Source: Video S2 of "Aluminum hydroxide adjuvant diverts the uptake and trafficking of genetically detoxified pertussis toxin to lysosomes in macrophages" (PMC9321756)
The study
The authors use live imaging, inhibitors and markers of intracellular compartments to examine how macrophage-like cells interact with particles of the vaccine adjuvant aluminum hydroxide (AlOOH), and whether adsorption to these particles affects what happens inside cells to a vaccine antigen, genetically detoxified pertussis toxin.

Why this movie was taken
It is part of the basic description of cells meeting antigen-free, unlabelled AlOOH particles. The cells are U-937, a human macrophage-like line; for microscopy they were differentiated and made adherent with PMA for 48 h. They were incubated with AlOOH for 5 min at 37 °C before imaging. No inhibitor, opsonin or antigen was added. Single-panel brightfield time-lapse, grey only, with no fluorescent marker; the particles are not colour-coded. One frame every 35 s under culture conditions, shown at 5 frames per second; the printed clock (h:min:s) runs from 00:00:00 to 01:00:00. Scale bar 10 µm. Arrows, where present, were added by the authors. A companion movie shows RAW 264.7 mouse cells.

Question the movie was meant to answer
What do the cell surface and the nearby AlOOH particles do over about an hour, and how, if at all, do they interact?

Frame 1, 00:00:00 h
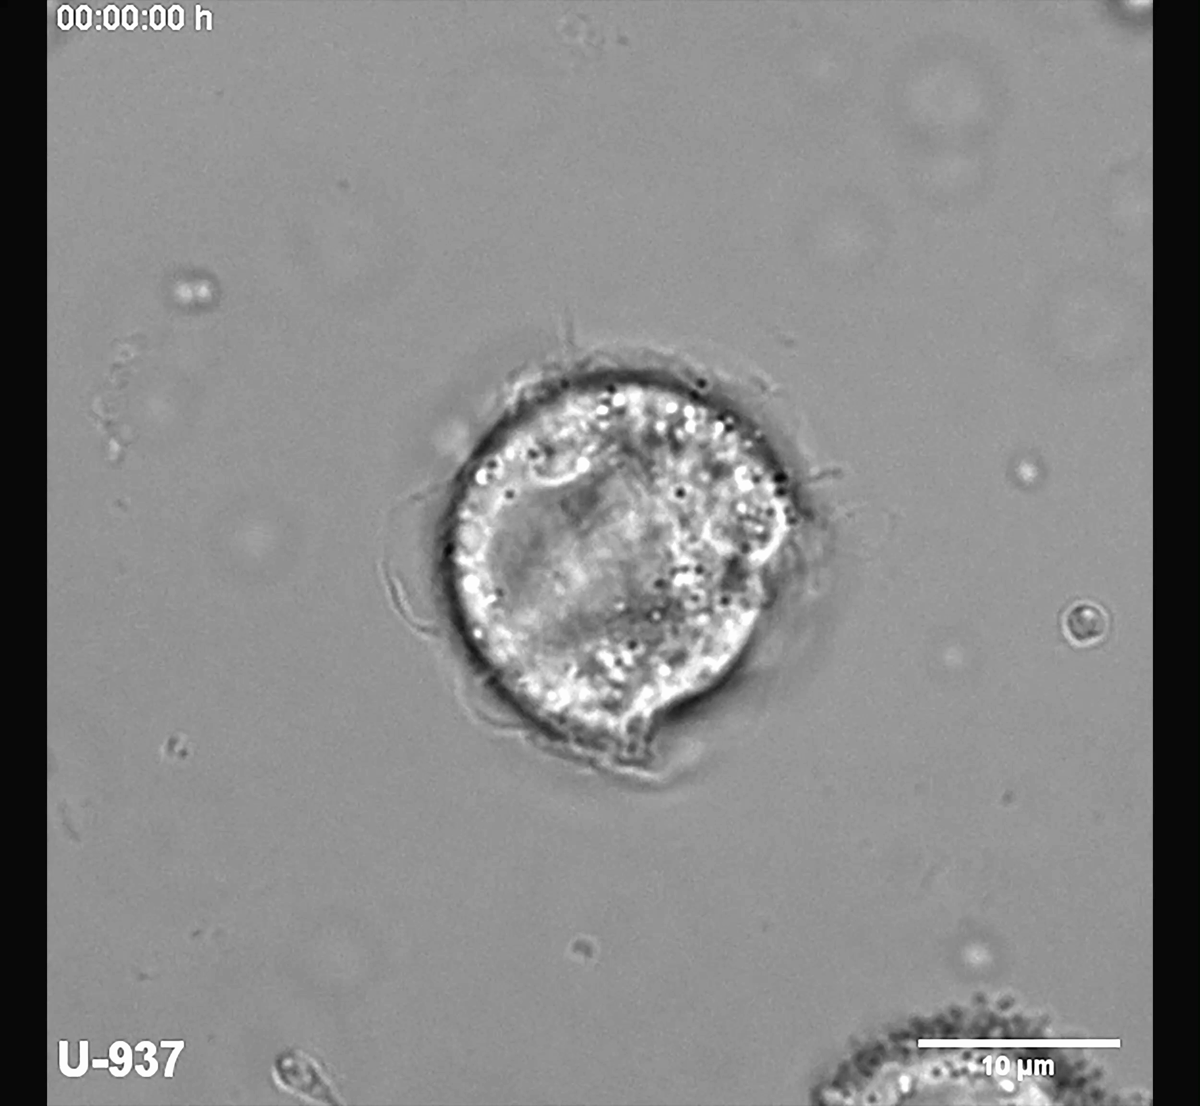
The PMA-differentiated U-937 cell at the centre is a macrophage-like cell, built to probe its surroundings and take up what it meets. In macrophages generally, actin polymerising under the plasma membrane pushes out filopodia and sheet-like ruffles, which can capture particles and close over them as phagosomes or macropinosomes. AlOOH forms aggregates of tiny crystals that are usually positively charged at neutral pH, so without opsonin they probably stick directly to the negatively charged surface or engage scavenger-type receptors. The movie asks whether such contact happens and whether the cell acts on it.

After 5 minutes with AlOOH, the cell is still rounded, about 17 µm across, with little spreading, but its surface is already active: hair-like projections radiate from the margin, thin curved membrane folds lie just outside it, and a short protrusion extends from one edge. A smooth region is probably the nucleus, surrounded by granular cytoplasm whose refractile dots could be lysosomes, lipid droplets or other vesicles. Without a label, I cannot call any of them internalised AlOOH. The scattered specks outside could be adjuvant aggregates or cell debris. The neighbouring cell, partly in view, carries a dense granular fringe, possibly attached particles or its own surface projections. No uptake can be judged yet.

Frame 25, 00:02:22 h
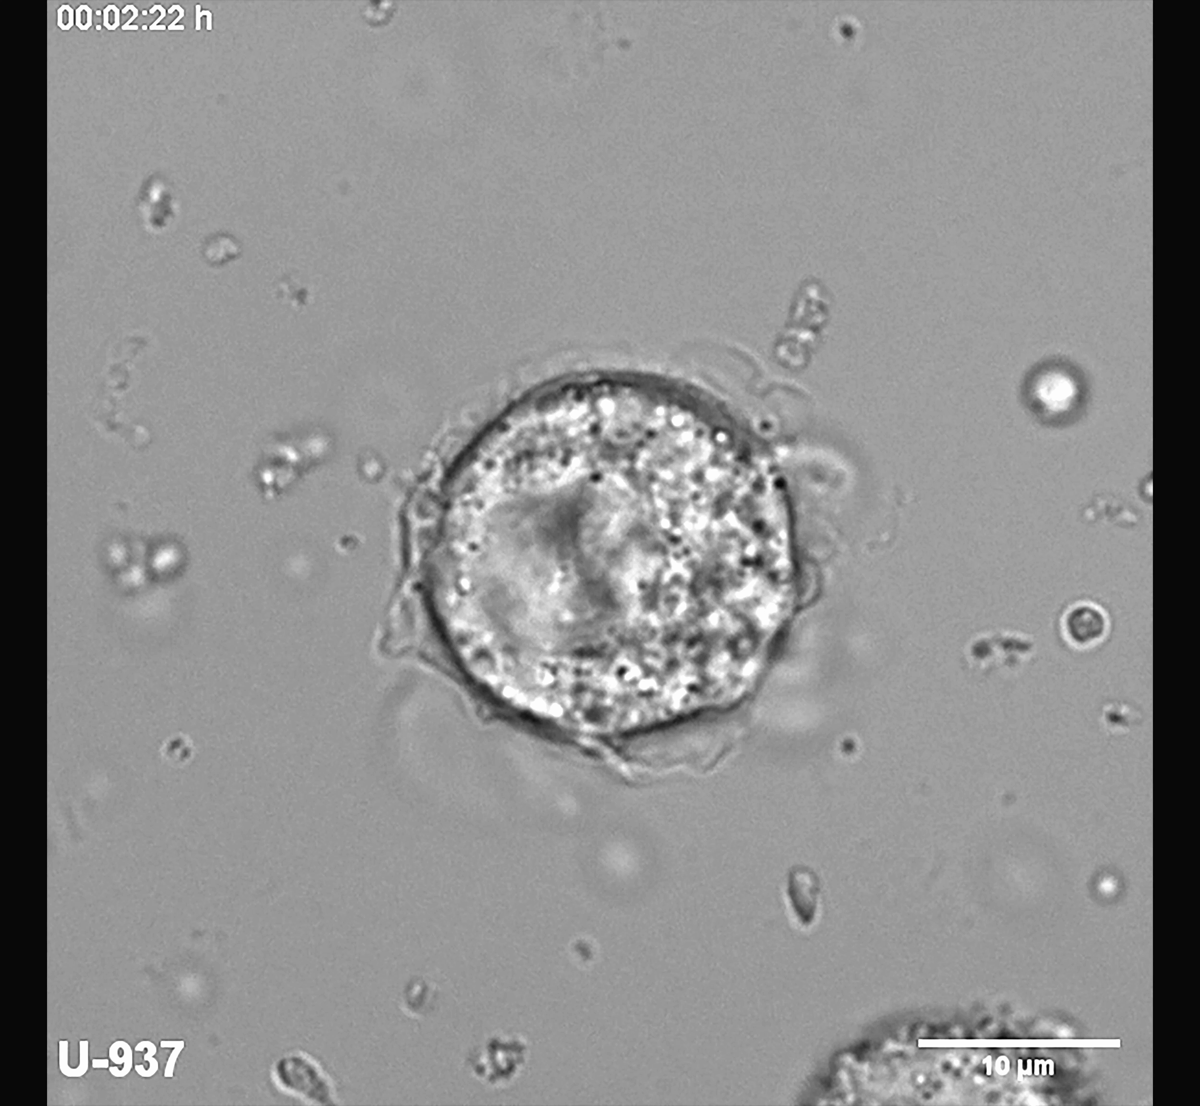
The macrophage is ruffling vigorously, throwing out thin membrane sheets and folding them back within tens of seconds while its body stays rounded and in place. The short protrusion seen at the start is gone within 35 s, replaced by a thin flap. Broader veils then rise at several points around the margin, including a looped fold that stands 2-3 µm off the side nearer the smooth, probably nuclear, region and by 02:22 lies along that edge. This speed fits actin-driven ruffling, probably Rac-Arp2/3 branched networks that assemble and collapse. PMA itself promotes ruffling through protein kinase C, so AlOOH need not be the trigger.

More clustered particles, probably AlOOH aggregates, are settling around the cell. Several hold position once down, while others still drift. One chain-like cluster now lies within about a micrometre of a fold, but I see no clear attachment, pulling or enclosure. The loops could trap fluid or particles; no closure is resolved.

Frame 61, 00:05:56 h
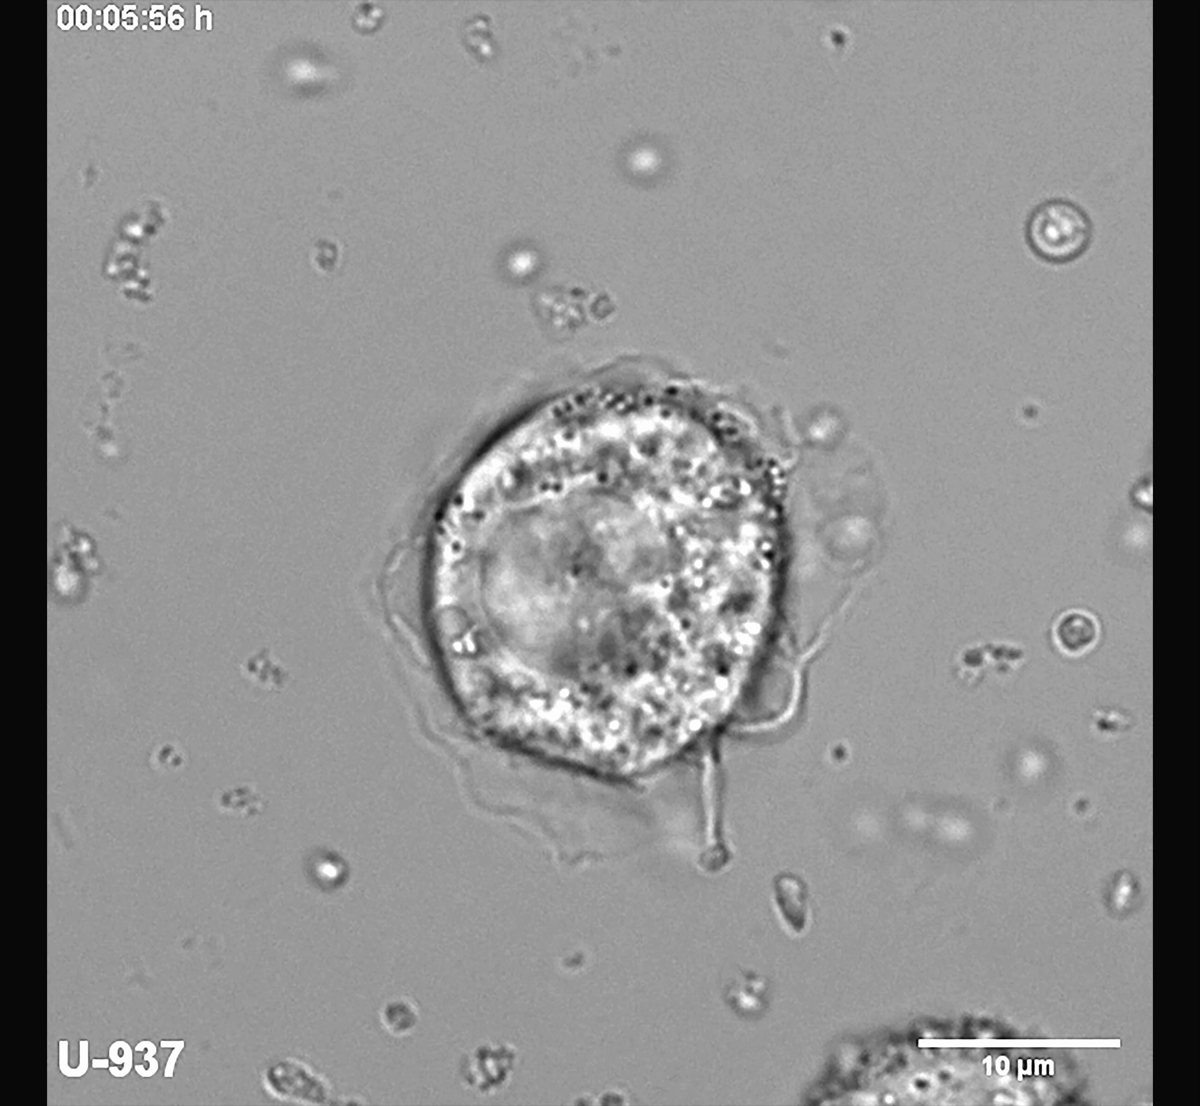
The macrophage now reaches beyond its ruffles and makes what looks like its first direct contact with a particle. Within 35 s, a straight, thin protrusion about 6 µm long extends from the lower margin and ends at a small particle, probably an AlOOH aggregate, that had settled at that spot by 05:20. It could be a filopodium of bundled actin or the edge of a folded ruffle seen side-on; retraction with the particle attached would demonstrate capture. An earlier hooked projection came and went within about a minute without visible cargo, so reaching out may be exploratory. The chain-like cluster near a fold at 02:22 left without being caught.

Ruffling has also broadened into veils reaching 4-5 µm from the body, while the round margin becomes angular, probably under cortical tension. A clear vesicle near the nucleus could be a macropinosome, but its formation is not resolved.

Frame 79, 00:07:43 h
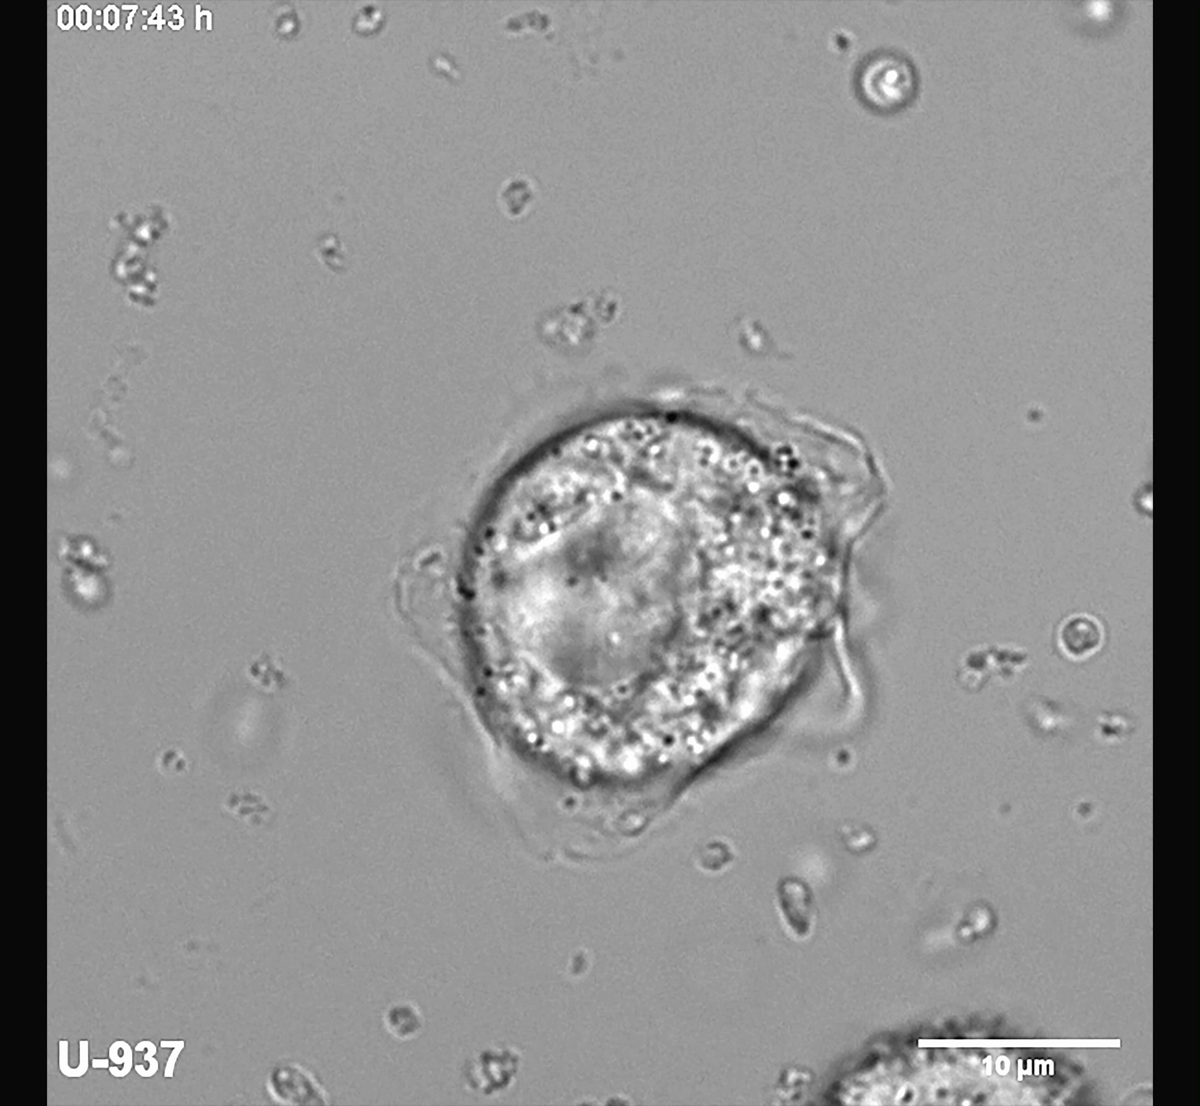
The macrophage lets its first contact go and begins shifting its body. The thin protrusion withdraws within about 35 s, but the particle at its tip stays where it was through 07:43. This touch therefore did not become capture: adhesion was probably too weak, or the particle was held more firmly by the substrate.

Meanwhile the cell body moves about 2 µm toward the side with the tall folds, while settled particles nearby keep their positions, so this is not stage drift. Granular cytoplasm bulges that way, with the probable nucleus toward the opposite side, suggesting emerging polarity. Rac-driven actin protrusion in front with myosin contraction behind could produce this, but ruffles persist around much of the margin, so it may be only a brief lurch.

The folds keep remodelling, and one forms an angular veil about 3 µm beyond the leading margin. Small granules now lie within the lower and trailing veils; they could be adhering AlOOH, but their entry into the cell is not seen.

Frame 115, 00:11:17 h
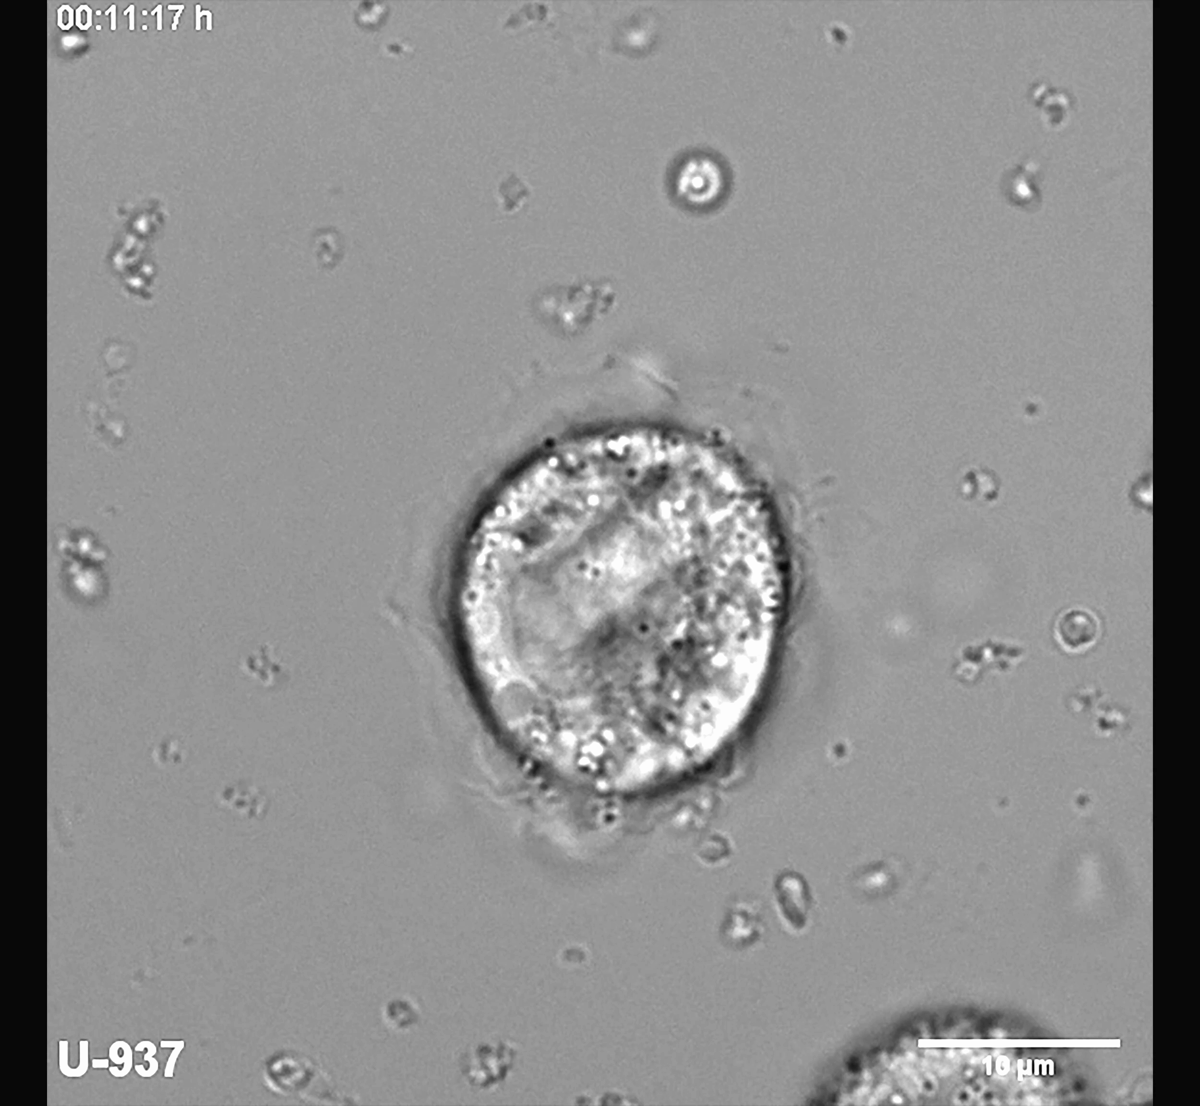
The macrophage reverses its lurch: the granular bulge draws back by about 3 µm, while the opposite margin hardly moves. Most of this retraction comes after 09:30, and by 11:17 the cell is narrower, rounder and smoother-edged. Actomyosin contraction of the cortex, with protrusion failing on that side, could explain it. The earlier suggestion of emerging polarity now looks too strong, since it was a transient bulge.

The tall folds collapse first. By 08:54 they lie against the body and outline clear, oval spaces at the lower margin. Folds closing like this can form macropinosomes, and a clear space lies just inside the smoothed margin at 10:06, but it is lost by 11:17, so fluid uptake is possible rather than shown. Clear vesicles near the opposite margin at 11:17 have no traceable origin. The remaining veils look low and faint, partly perhaps from a focus change.

Small granules continue to gather in the veils and along the margin, and a drifting cluster, probably AlOOH, reaches the lower fringe by 11:17. Drift alone could have brought it there; neither pulling nor engulfment is visible.

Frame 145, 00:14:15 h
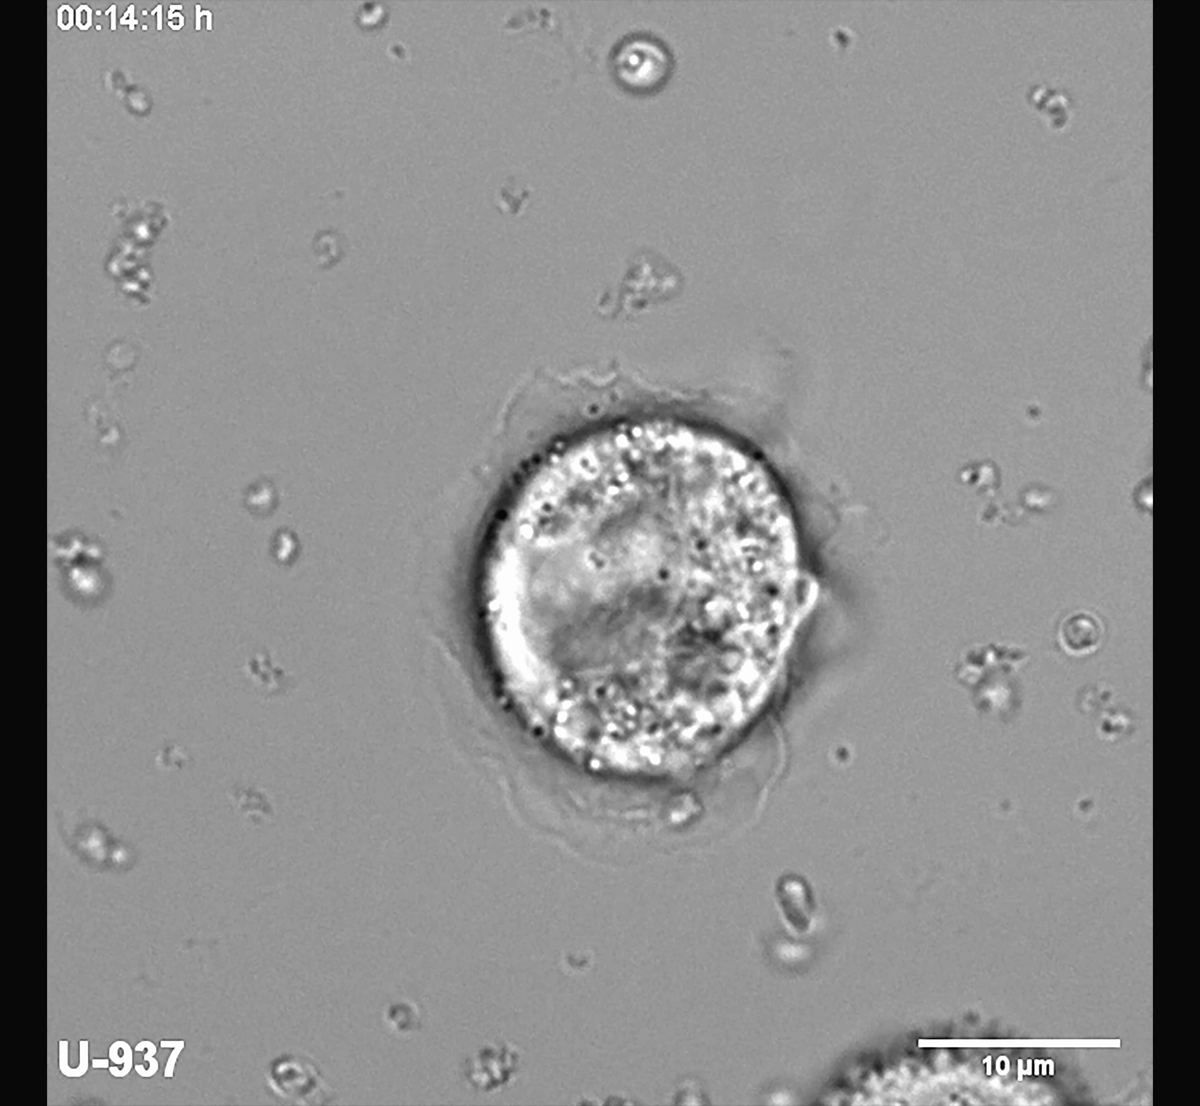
The macrophage is ruffling strongly again, and for the first time a particle outside it moves inward with its veils. This is probably the same aggregate that the thin protrusion touched at 05:56 and released: it held its place just outside the lower margin until 12:28. It then travels about 3 µm toward the body in under two minutes, while a rod-shaped neighbour beyond the fringe stays put. By 14:15 the veil's edge lies outside the particle, which sits close to the cell body. Its speed, near 1.7 µm/min, fits adhesion to membrane carried back by retrograde actin flow, which moves at 1-5 µm/min along protrusions of other cells (PMC2518865), although drift remains possible. A failed first touch therefore need not rule out later capture. The particle still appears at the surface, so uptake is not shown.

On the side of the earlier bulge, a curved fold rises by 11:53 and collapses by 13:04. A thicker loop follows at 13:39 and folds against the margin by 14:15. Rounded spaces in the nearby cytoplasm could be macropinosomes, but no closure is resolved. The body rounds up and shifts about 1 µm toward that side, too little to call migration.

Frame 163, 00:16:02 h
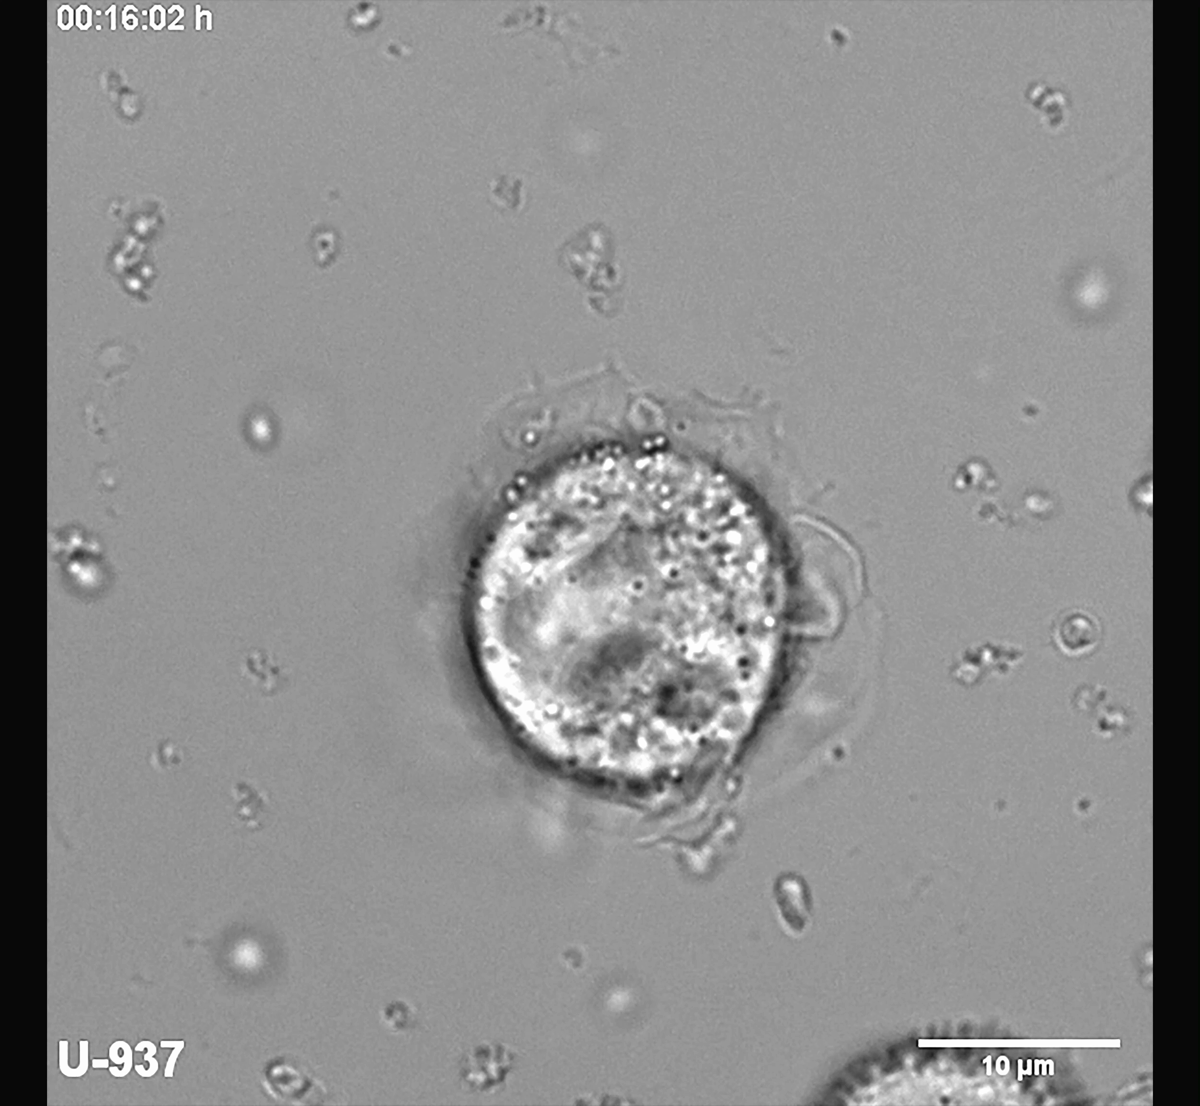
The macrophage shifts its ruffling around the cell. On the side of the folded loop, it throws a broad veil about 4-5 µm out within 35 s; by 15:26 the upper part has collapsed, and by 16:02 a thick, curled fold has risen there inside a fainter sheet. Lower-left veils meanwhile withdraw. Such turnover fits local bursts of actin assembly, probably competing for a shared pool of actin and regulators. The curl could trap fluid, but no closure is visible.

The sheet's edge reaches a small particle that stays in place, so contact alone does not pull it in. The probable capture at 14:15 becomes hard to follow: a small bright spot remains near the margin at 14:51 and 15:26, then it is lost, so uptake, release and loss of focus all remain possible. A cluster now at the lower fringe may be a different, blurred particle that settled there. Fine granules also line the upper margin and veil, possibly adhering AlOOH.

